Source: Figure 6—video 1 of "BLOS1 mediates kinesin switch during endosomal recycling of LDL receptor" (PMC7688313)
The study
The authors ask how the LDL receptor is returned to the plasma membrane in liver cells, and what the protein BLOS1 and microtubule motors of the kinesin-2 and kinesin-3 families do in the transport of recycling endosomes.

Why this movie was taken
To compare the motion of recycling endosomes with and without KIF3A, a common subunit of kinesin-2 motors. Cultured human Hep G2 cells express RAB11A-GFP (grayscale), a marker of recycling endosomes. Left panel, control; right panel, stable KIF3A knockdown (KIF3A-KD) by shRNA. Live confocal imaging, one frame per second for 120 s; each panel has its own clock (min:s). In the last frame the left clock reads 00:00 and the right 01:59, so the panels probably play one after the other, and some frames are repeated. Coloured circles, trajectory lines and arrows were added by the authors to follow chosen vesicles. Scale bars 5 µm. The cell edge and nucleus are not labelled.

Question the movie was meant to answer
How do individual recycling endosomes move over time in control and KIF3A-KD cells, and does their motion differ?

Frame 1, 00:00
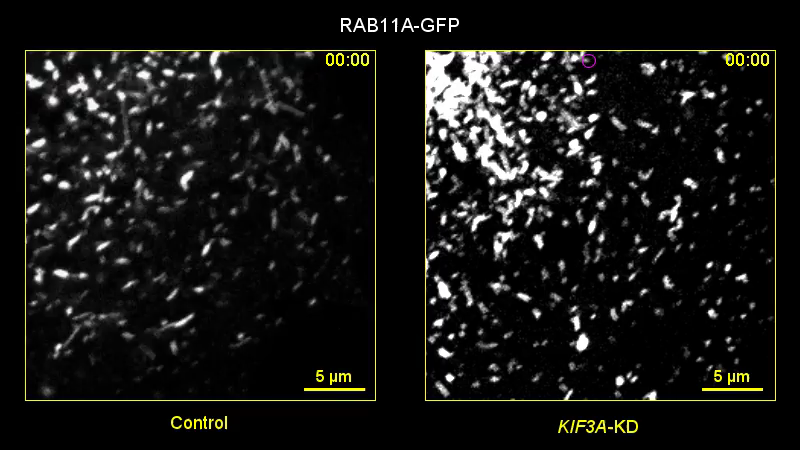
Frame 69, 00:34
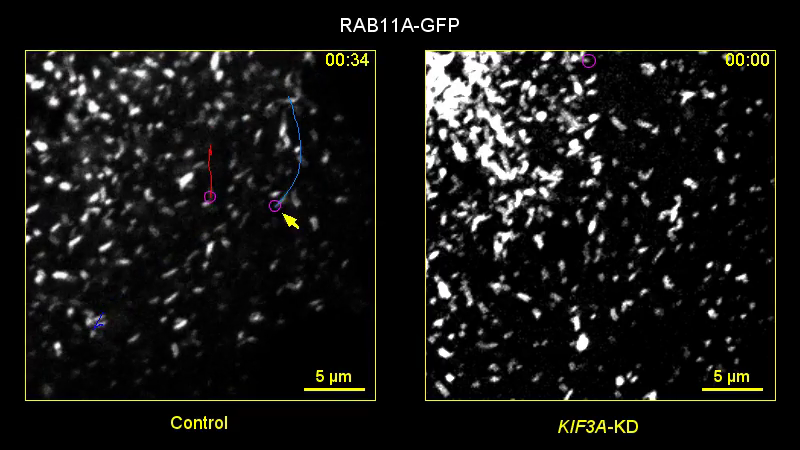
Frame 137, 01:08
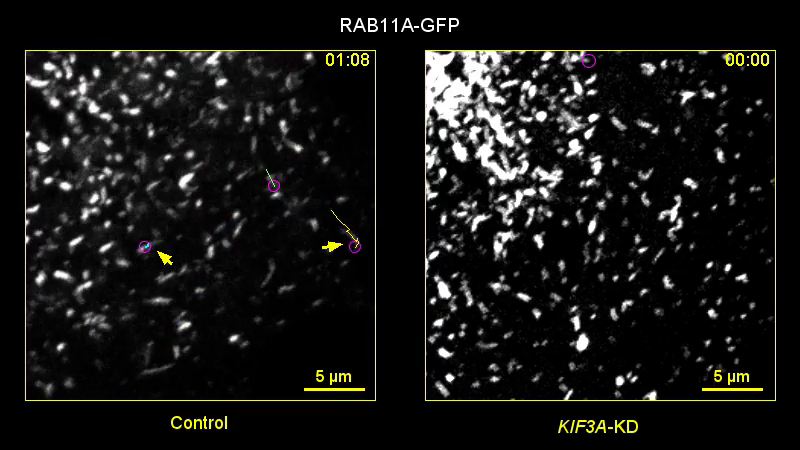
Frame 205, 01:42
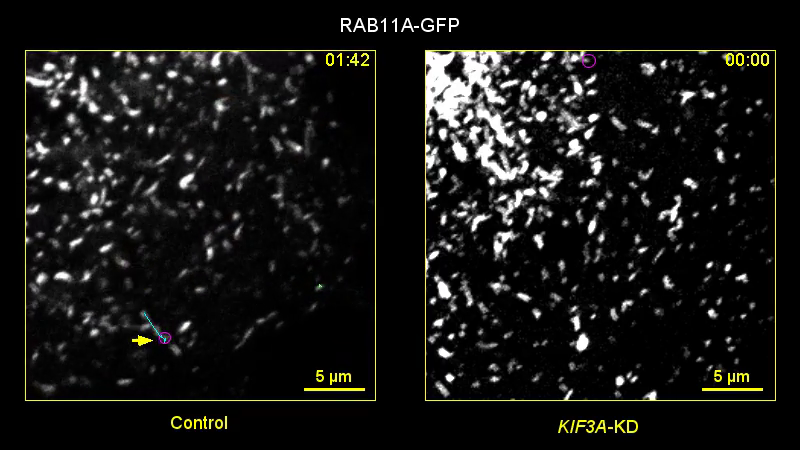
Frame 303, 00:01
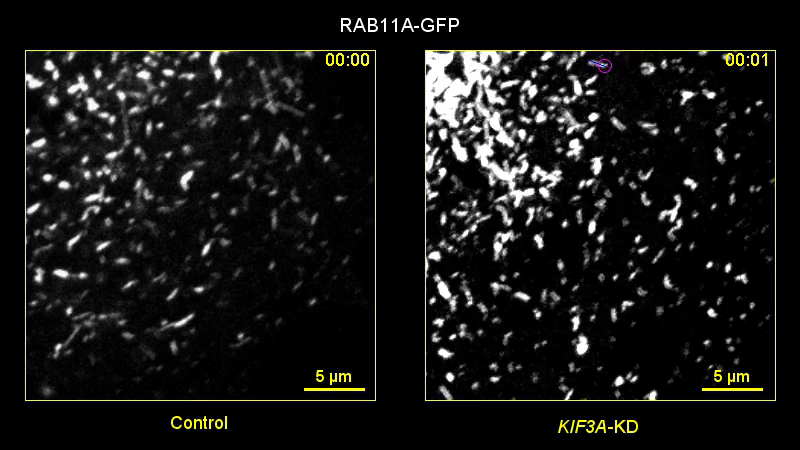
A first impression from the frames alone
Memory of heading after a pause may be what KIF3A supports, not speed. Seen, by the tally in the summary: control carriers resume within about 40° of their heading in nine of ten pauses, KIF3A-KD carriers in three of seven, with overlapping run speeds. Known: reconstituted vesicles show opposing motors competing mainly during pauses. Inference: kinesin-2 may stay attached through a pause and bias which motor wins next. Small numbers, selected tracks and one cell per condition limit this.

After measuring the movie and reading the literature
Loss of KIF3A makes paused carriers turn back
Among the vesicles the authors marked, in one cell of each kind, control vesicles carried on in the same direction after 9 of 9 pauses and those lacking KIF3A after 3 of 7, at similar speed, but the paper already plots this turning back and chose the vesicles to show it.

The test that would settle this, heading across pauses in unselected vesicles of many cells, could not be run. There is one cell per condition, and whole-field tracking lost identity 78 times on 234 marked control positions. Its raw tallies, 14 of 55 control and 28 of 94 knockdown pauses keeping heading, show no control advantage.

What can be checked is the authors' marked tracks. Recycling endosomes carry the LDL receptor back to the cell surface in runs broken by pauses. After pauses of 3 s or more, control carriers kept heading within 45 degrees in 9 of 9, knockdown carriers in 3 of 7, or 3 of 6 when a pause counted twice is merged. Other pause definitions shift the counts but not their order. Median moving speed was 0.94 um/s in both, and 0.89 um/s in straight runs found without the circles. In BLOC1S1 knockdown 10 of 16 marked segments went out and back, as did 7 of 13 in KIF3A knockdown and 0 of 7 in control.

Several measurements weaken this. The caption says knockdown carriers were circled to show reversal. Unselected runs had the same outward and inward balance in both cells. Pairing run ends with later starts gave only five knockdown pairs, none reversed. One scored change was a sideways turn by a carrier that stayed inward, and one reversal left a spot behind, so fission is possible.

'Memory of heading' is wider than the data. Marked knockdown carriers entering a slow point inward left inward 18 of 18 times; outward ones split 8 to 6, whatever centre was assumed. But at pauses of 3 s or more this rests on 2 inward and 4 outward events, 2 of 13 inward entries in BLOC1S1 knockdown did turn outward, and the control figures change with the centre. So an outward-only loss is a suggestion for this one cell. Whether kinesin-2 stays attached through a pause is untested: no motor is labelled, and the authors' crossing-passage model fits equally well.

The main result is in the source paper: text, Fig 6d (about 82% forward in control, 15% in knockdown) and Fig 7d (10% and 79% reversal at crossings). Fig 6 supplement 1 shows unchanged microtubule growth, not endosome motion. I found no endosome speed comparison. Competition between motors during pauses, with run speed unaffected, is known from vesicles carrying dynein and a kinesin-3. What is left as new is similar speed in these tracks and a tentative one-sided loss.

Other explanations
1. Author selection makes or enlarges the contrast. For: the caption says circled KD carriers show reversal; no blinding; unselected runs have the same outward/inward balance. Against: Figs 6d and 7d report larger counts, though how events were picked is not described in passages read. About 70% for part of the size in this movie, 15% for all of it.
2. Failed passage at microtubule crossings (authors' model, Fig 8), not motor retention. For: Fig 7d, reversal at crossings 10% control, 79% KD. Microtubules are unlabelled here, so the two cannot be separated. About 50%, as mechanism within the best explanation.
3. Track turns or fission scored as reversal. For: the 75/81 deg pause is a sideways turn while staying inward; in frames 493-509 a spot stays at the turning point after the carrier leaves. Against: 7 of 13 KD segments go out and back. About 20% for some events.
4. Display scaling: 3.5% saturated pixels in the KD panel, 0.09% in control. It harms automated detection; under 10% to change followed carriers.
5. Altered microtubules: the paper reports no difference in growth rate (Fig 6 supplement 1b, 231 and 224 tips). Under 10%.

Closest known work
Nearest: PMC7688313 (source, opened). Same observation, plotted with larger n. Left over as new: only that speed is similar in the marked tracks, and a tentative outward-only loss. PMC10662051 (opened in passages): vesicles with dynein and kinesin-3 in vitro; 81% of 145 reversals follow a pause, opposing motors do not slow runs, reversal pauses are longer (5.2 s against 2.4 s). Same idea of competition in pauses; differs in having no kinesin-2 and no cells. PMC9355896 (opened in passages): KIF3A and KIF13A act in one pathway for MT1-MMP vesicles and either knockdown abolishes movement to the periphery; passages read do not analyse pauses. PMC9545524 (not opened, abstract only): kinesin-1, -2 and -3 compete with dynein.

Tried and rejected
Whole-field spot tracking: rejected, 78 identity switches on 234 marked control positions; its tallies (14 of 55 control, 20 of 63 with matched contrast, 28 of 94 KD) do not show the control advantage. Mover-only runs: 158 control and 110 KD against 20-26 and 47-57 in shuffled stacks; usable for speed and direction, noisier in KD. Run-end to run-start pairs, wait >=2 s, strict: control 8 forward, 2 reverse (null over ten shifts 21, 33), 5 and 1 with matched contrast; KD 5 pairs, 2 forward, 0 reverse, so no KD loss is seen. Loose: control 31 forward, 36 reverse (matched contrast 24, 21), KD 32, 43; mostly chance runs, inconclusive. ERC centre varied: KD tally unchanged, control tally unstable. Segments with out-and-back motion, 0/7 against 7/13: Fisher p = 0.044, weak because tracks were selected. Fig 7 videos 2 and 3 look alike in frames viewed but differ in pixels (mean 2.7); no claim of a duplicate.

